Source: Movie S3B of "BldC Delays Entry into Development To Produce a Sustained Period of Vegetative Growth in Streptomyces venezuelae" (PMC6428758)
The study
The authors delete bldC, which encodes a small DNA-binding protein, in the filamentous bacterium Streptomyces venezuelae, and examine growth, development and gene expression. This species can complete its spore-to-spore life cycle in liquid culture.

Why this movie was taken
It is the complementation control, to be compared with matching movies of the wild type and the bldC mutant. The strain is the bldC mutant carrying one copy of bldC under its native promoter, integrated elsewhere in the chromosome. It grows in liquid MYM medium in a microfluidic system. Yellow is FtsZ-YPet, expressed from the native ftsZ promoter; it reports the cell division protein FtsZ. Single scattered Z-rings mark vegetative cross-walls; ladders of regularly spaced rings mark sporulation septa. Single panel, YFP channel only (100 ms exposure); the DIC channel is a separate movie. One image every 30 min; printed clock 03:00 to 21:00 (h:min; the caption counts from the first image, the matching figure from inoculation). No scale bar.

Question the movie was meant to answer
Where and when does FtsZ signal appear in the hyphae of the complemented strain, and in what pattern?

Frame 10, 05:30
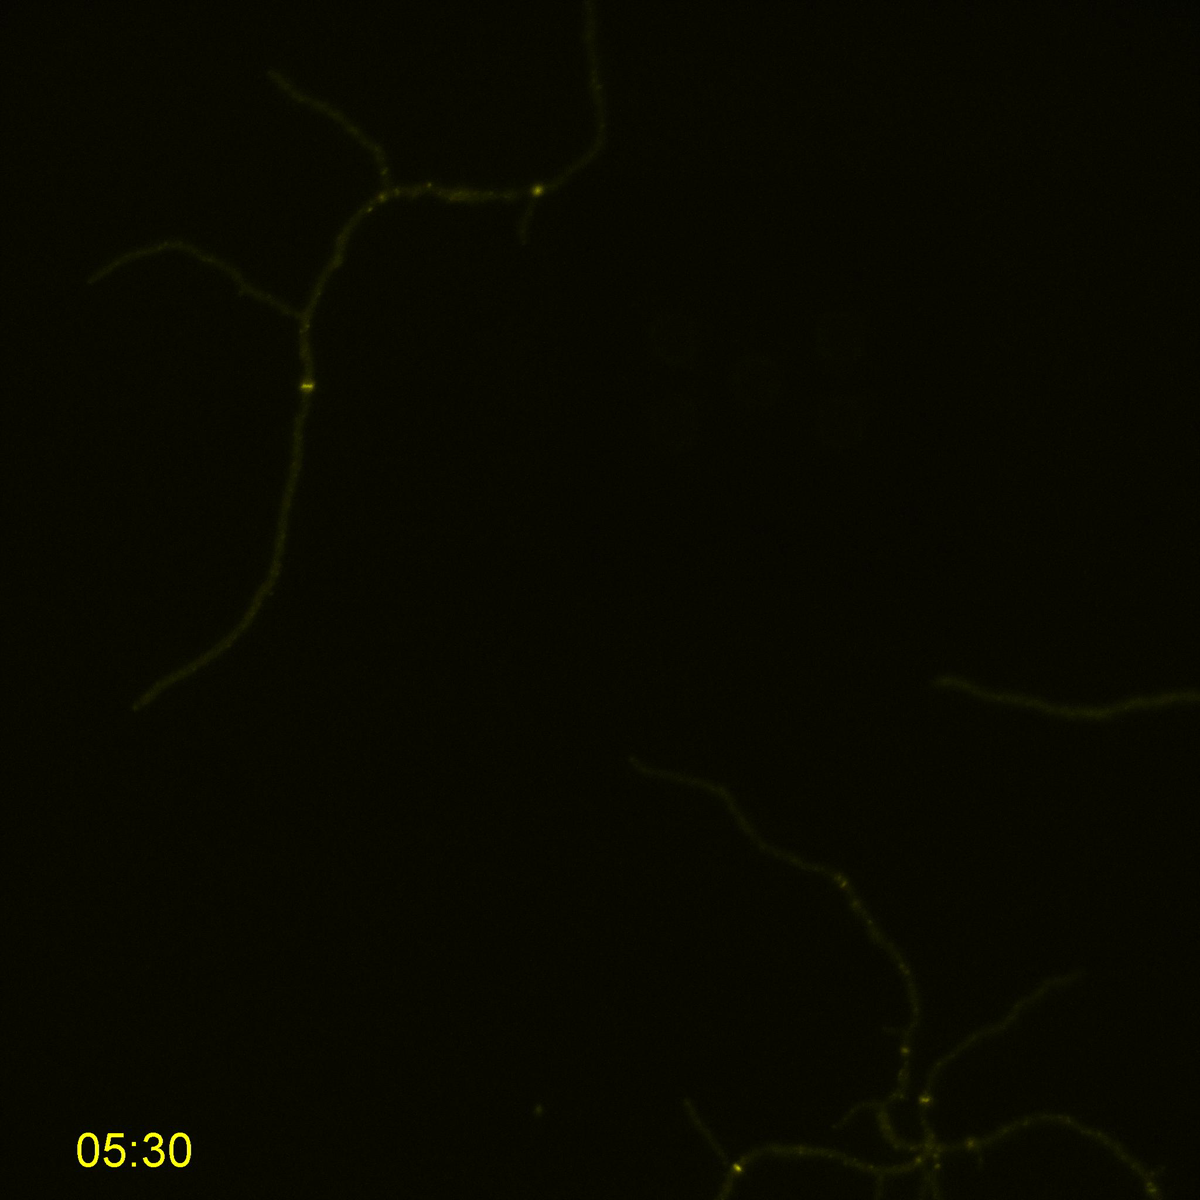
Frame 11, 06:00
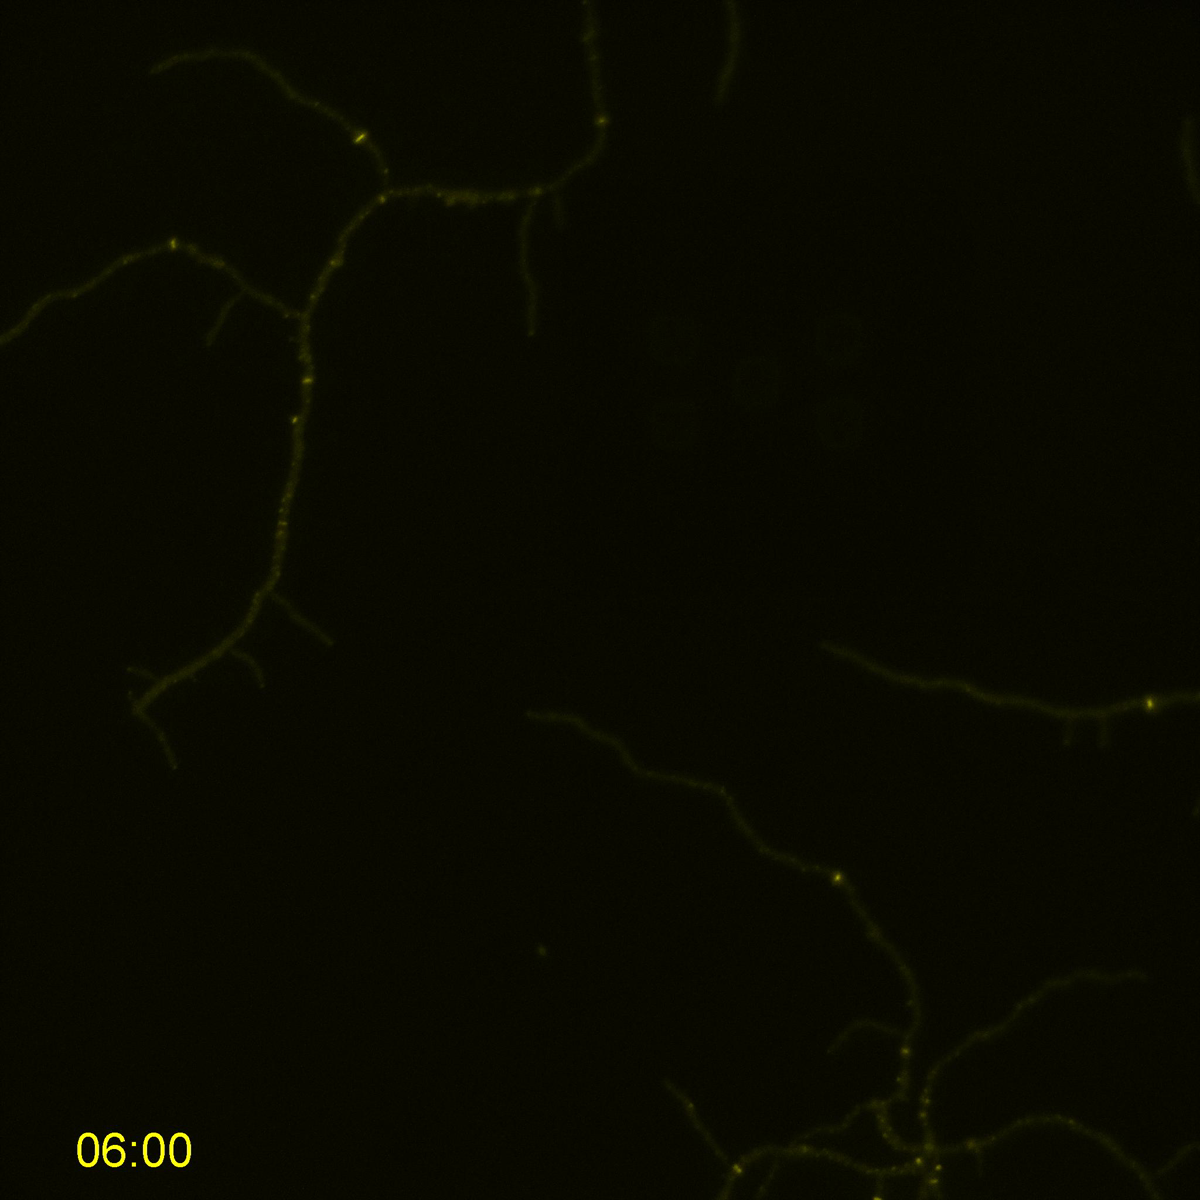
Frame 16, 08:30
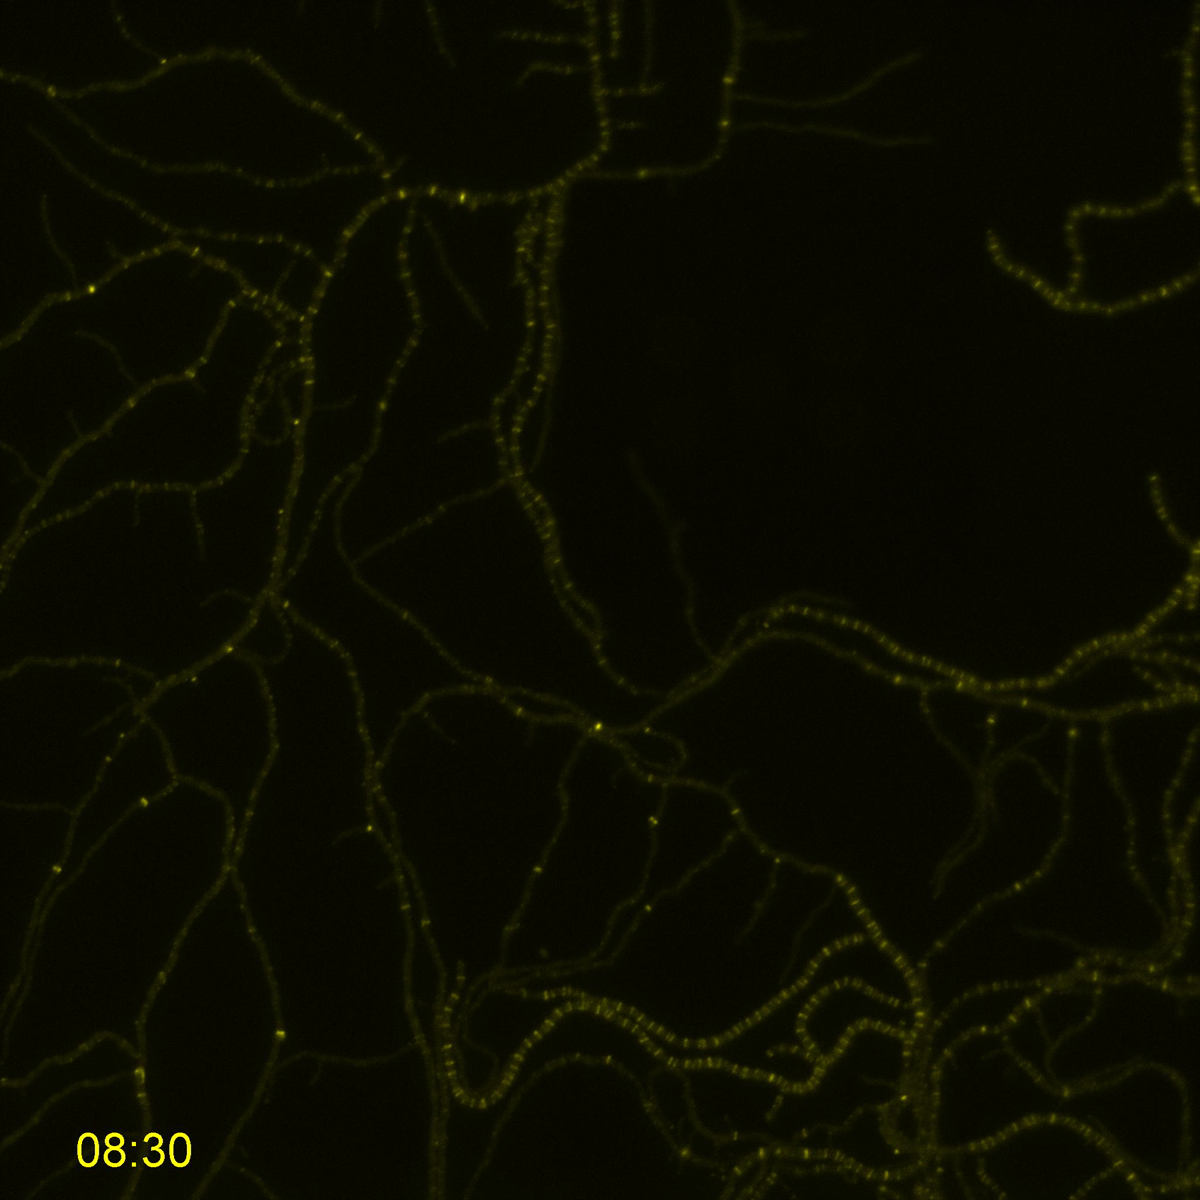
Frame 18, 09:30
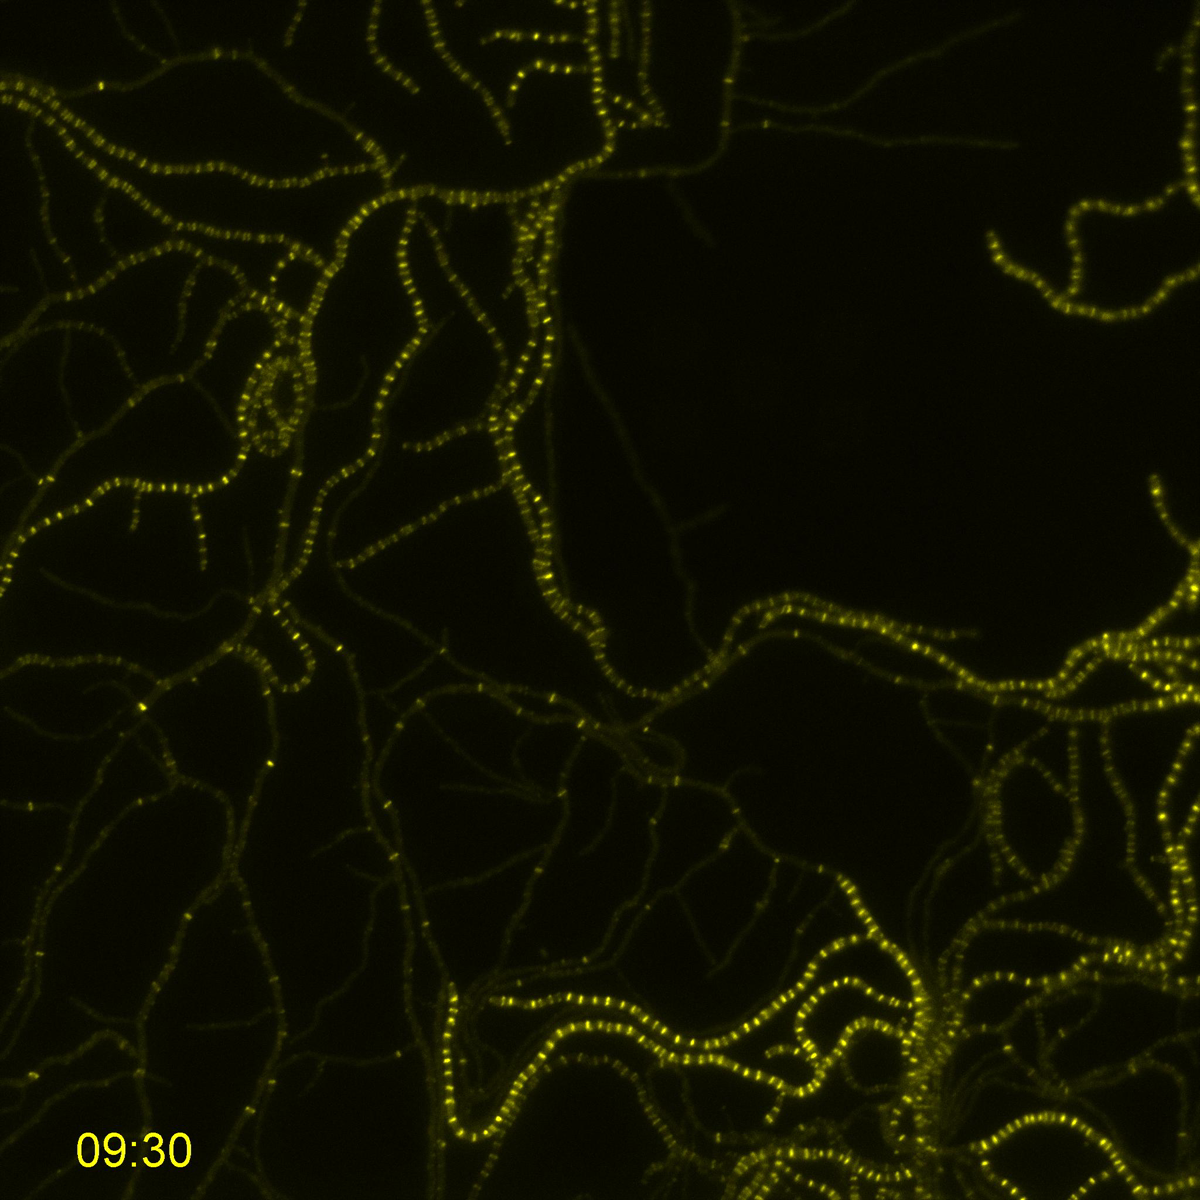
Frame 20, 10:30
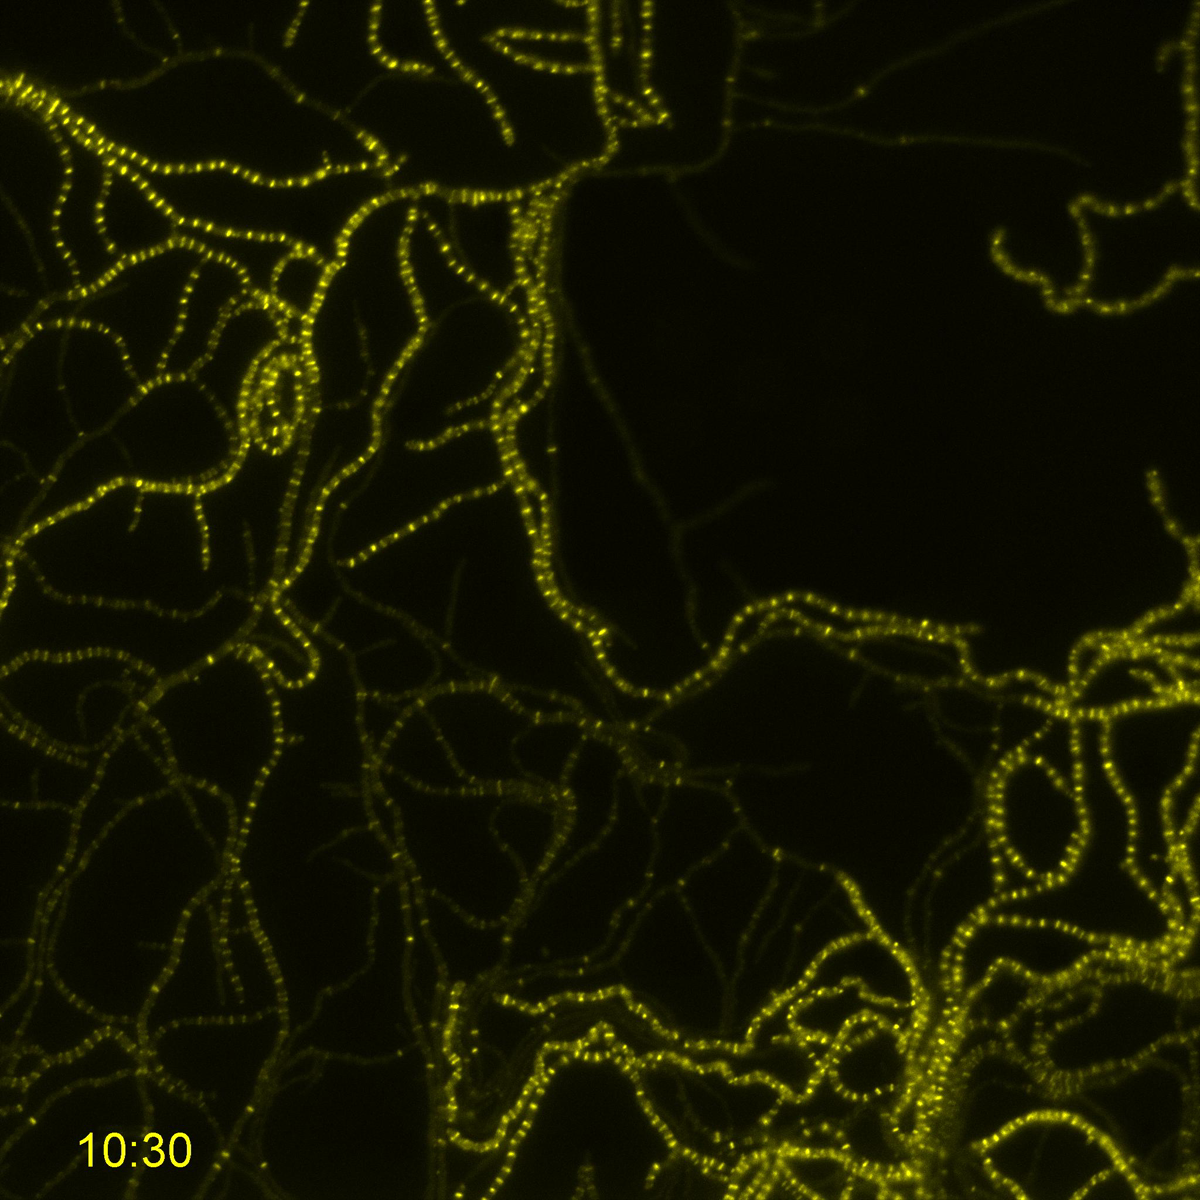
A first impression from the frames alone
A vegetative Z-ring site from 06:00 appears to become the abrupt ladder border at 08:30. FtsZ-YPet forms a single focus at one site on this trunk at 05:30. It is brightest at 06:00, and a weaker focus stays at the same place until about 08:00. From 08:30 to 11:00 the ladder on the germling side ends at what looks like the same site, while the trunk on the tip side keeps only scattered, weak foci. The notes suspected that cross-walls set such borders but could not show it. Here the earlier ring marks a candidate wall. Inference: a septum built there separated two compartments, which then differed in commitment by hours. The wall itself is not visible, and this is one site.

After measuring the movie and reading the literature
Old division rings mark later spore-chain borders
In one movie of this thread-like bacterium, all six sharp borders measured between a stretch that turns into spores and one that does not lay where a single division ring had appeared hours earlier, which suggests that early cross-walls split a hypha into parts with separate timing, although a wild-type movie did not confirm the link by count.

Streptomyces hyphae grow as long shared tubes cut now and then by cross-walls, and are later chopped into spores by ladders of FtsZ rings. The first reader saw one ladder end where a single ring had stood hours before.

Limits first. Nothing here shows a closed wall or a regulator's activity on either side, so cause is untested. And the wild-type movie did not repeat the link by count: 3 of 7 borders, 2.4 expected by chance.

The observation itself holds. On the registered trunk the ring lies at 245-246 px from 06:00 to 08:30 and is still resolved at 246-247 px at 09:30 and 10:00, beside the last ladder rings. FtsZ signal is 5-6 times higher on the germling side. At 05:30 there is a doublet mainly 10 px away, not a single focus on the site. The wall may not be wholly invisible: DIC shows a dark bar there from about 06:00-06:30, but a new branch beside it confounds this, and such bars do not match ring sites consistently.

The two sides then differ. The branch just beyond the ring stays dim and keeps growing; the next one, on the other side, fills with a ladder along with its trunk. Only the germling side breaks into spores on schedule. Later a second ladder fills just the stretch between two other old rings.

Within this movie it is not a single lucky site. On four hand-traced hyphae, 6 of 6 detected borders lay within 10 px of a ring already seen in at least three frames, 1.2 expected; without the reported trunk, 5 of 5. The rings came 2.5-3.5 h earlier. But at a 6 px tolerance only 2 of 6 match, near the limit of a coarse detector, and I fixed 10 px after a first test. The wild-type total rests mostly on one hypha crossed by others (2 of 6); its one clean border does match. The converse fails: only 6 of 16 persistent early rings became borders, and three on the reported trunk were swallowed by its ladder.

The best reading is that this ring built a cross-wall and that its two compartments committed at different times. A cross-wall would then permit, not dictate, a difference in timing.

The source paper says such rings divide hyphae into compartments; the text passages, Figure 3 and Text S1 do not connect them with ladder borders. The nearest paper, on SepX, already reports ladders confined to tip compartments, and spreading when cross-walls are missing. What is left as new is following individual rings into borders, in one strain and one movie.

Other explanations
1. Chance coincidence of a frequent ring with a border. For: wild-type count is at chance. Against: 5 of 5 other borders in the main movie, 1.1 expected. Hyphae were hand-picked and borders are treated as independent. About 6%.
2. Branch point, not ring, sets the border: a branch emerges within about 10 px of the ring at 06:30, and it partly confounds the DIC bar. Against: the ring precedes the branch, and another branch base inside the sporulating part makes no border. I did not test branch positions statistically. About 7%.
3. A position or age gradient with no wall. Against: a five-fold step within about one ring spacing, and a dark stretch (246-268 px) between two ladders. About 4%.
4. The ring is only the ladder's terminal ring. Against: it is present from 06:00. About 1%.
5. Registration, focus or overlap artefact. Against: ring and border are resolved in the same sharp frames (18, 19) and DIC agrees at this site. Overlap does affect W1. About 1%.
6. FtsZ level differs across the wall but development does not. Against: DIC shows spores on one side only. About 1%.

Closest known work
PMC8748795 (SepX, S. venezuelae; passages opened): nearest. Wild-type Z-ladders form rapidly and near synchronously within the tip compartment; without cross-walls (sepX mutant) they appear through the whole mycelium; the authors propose that compartments promote ordered progression through the life cycle. Same: the cross-walled compartment is the unit of sporulation, with genetic support that this movie lacks. Left as new: following individual vegetative rings in time into ladder borders, and ladders in older and intercalary stretches as well as at tips.
PMC4852455 (ParAB; passages opened): sporogenic compartment as the unit of septation; no ring-to-border tracking in the passages read.
PMC8262882 (division of labour; passages opened): colony-scale reporters; the search found nothing on cross-walls.
PMC2625393 (FtsZ imaging; passages opened): cross-walls and ladders, no link as borders in the passages read.
PMC4909990 (abstract opening only): states that cross-walls separate physiologically distinct compartments. PMC4990651 (abstract opening only): membrane sub-compartments.

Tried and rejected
First border test (8 px tolerance, rings in 2 frames): 8 of 14, 4.3 expected, p 0.016. I then moved to 10 px and 3 frames, after seeing the first result, so p values are descriptive.
Tolerance sweep: pooled 4, 7, 9, 9, 9 of 13 at 6, 8, 10, 12, 15 px; main 2, 5, 6, 6, 6 of 6; wild type 2, 2, 3, 3, 3 of 7, never above chance.
With stricter rings (prominence 40 or 60) the six clean borders outside the reported trunk fall to 5 of 6.
Filters dropped candidate steps seen in fewer than 3 frames or starting in the first 3 frames. One, M2 at 106 px (frames 13, 20-22), had no earlier ring available to match and could count against the claim.
My earlier draft said 7 of 7 after leaving out W1; that exclusion removes 4 unmatched wild-type borders, so the split by movie is reported instead. W1 is traced beside other hyphae and may contain false borders, but this was not shown border by border.
Lower-left trunk of S1B: apparent border belongs to another hypha alongside; dropped.
Mutant S2B: closely spaced rings from the earliest frames viewed, so no separate vegetative phase and no usable negative control.
DIC bar is not specific: present at 246 and, from about frame 14, at 165 px, a ring that made no border; absent at 268 and 375 px.

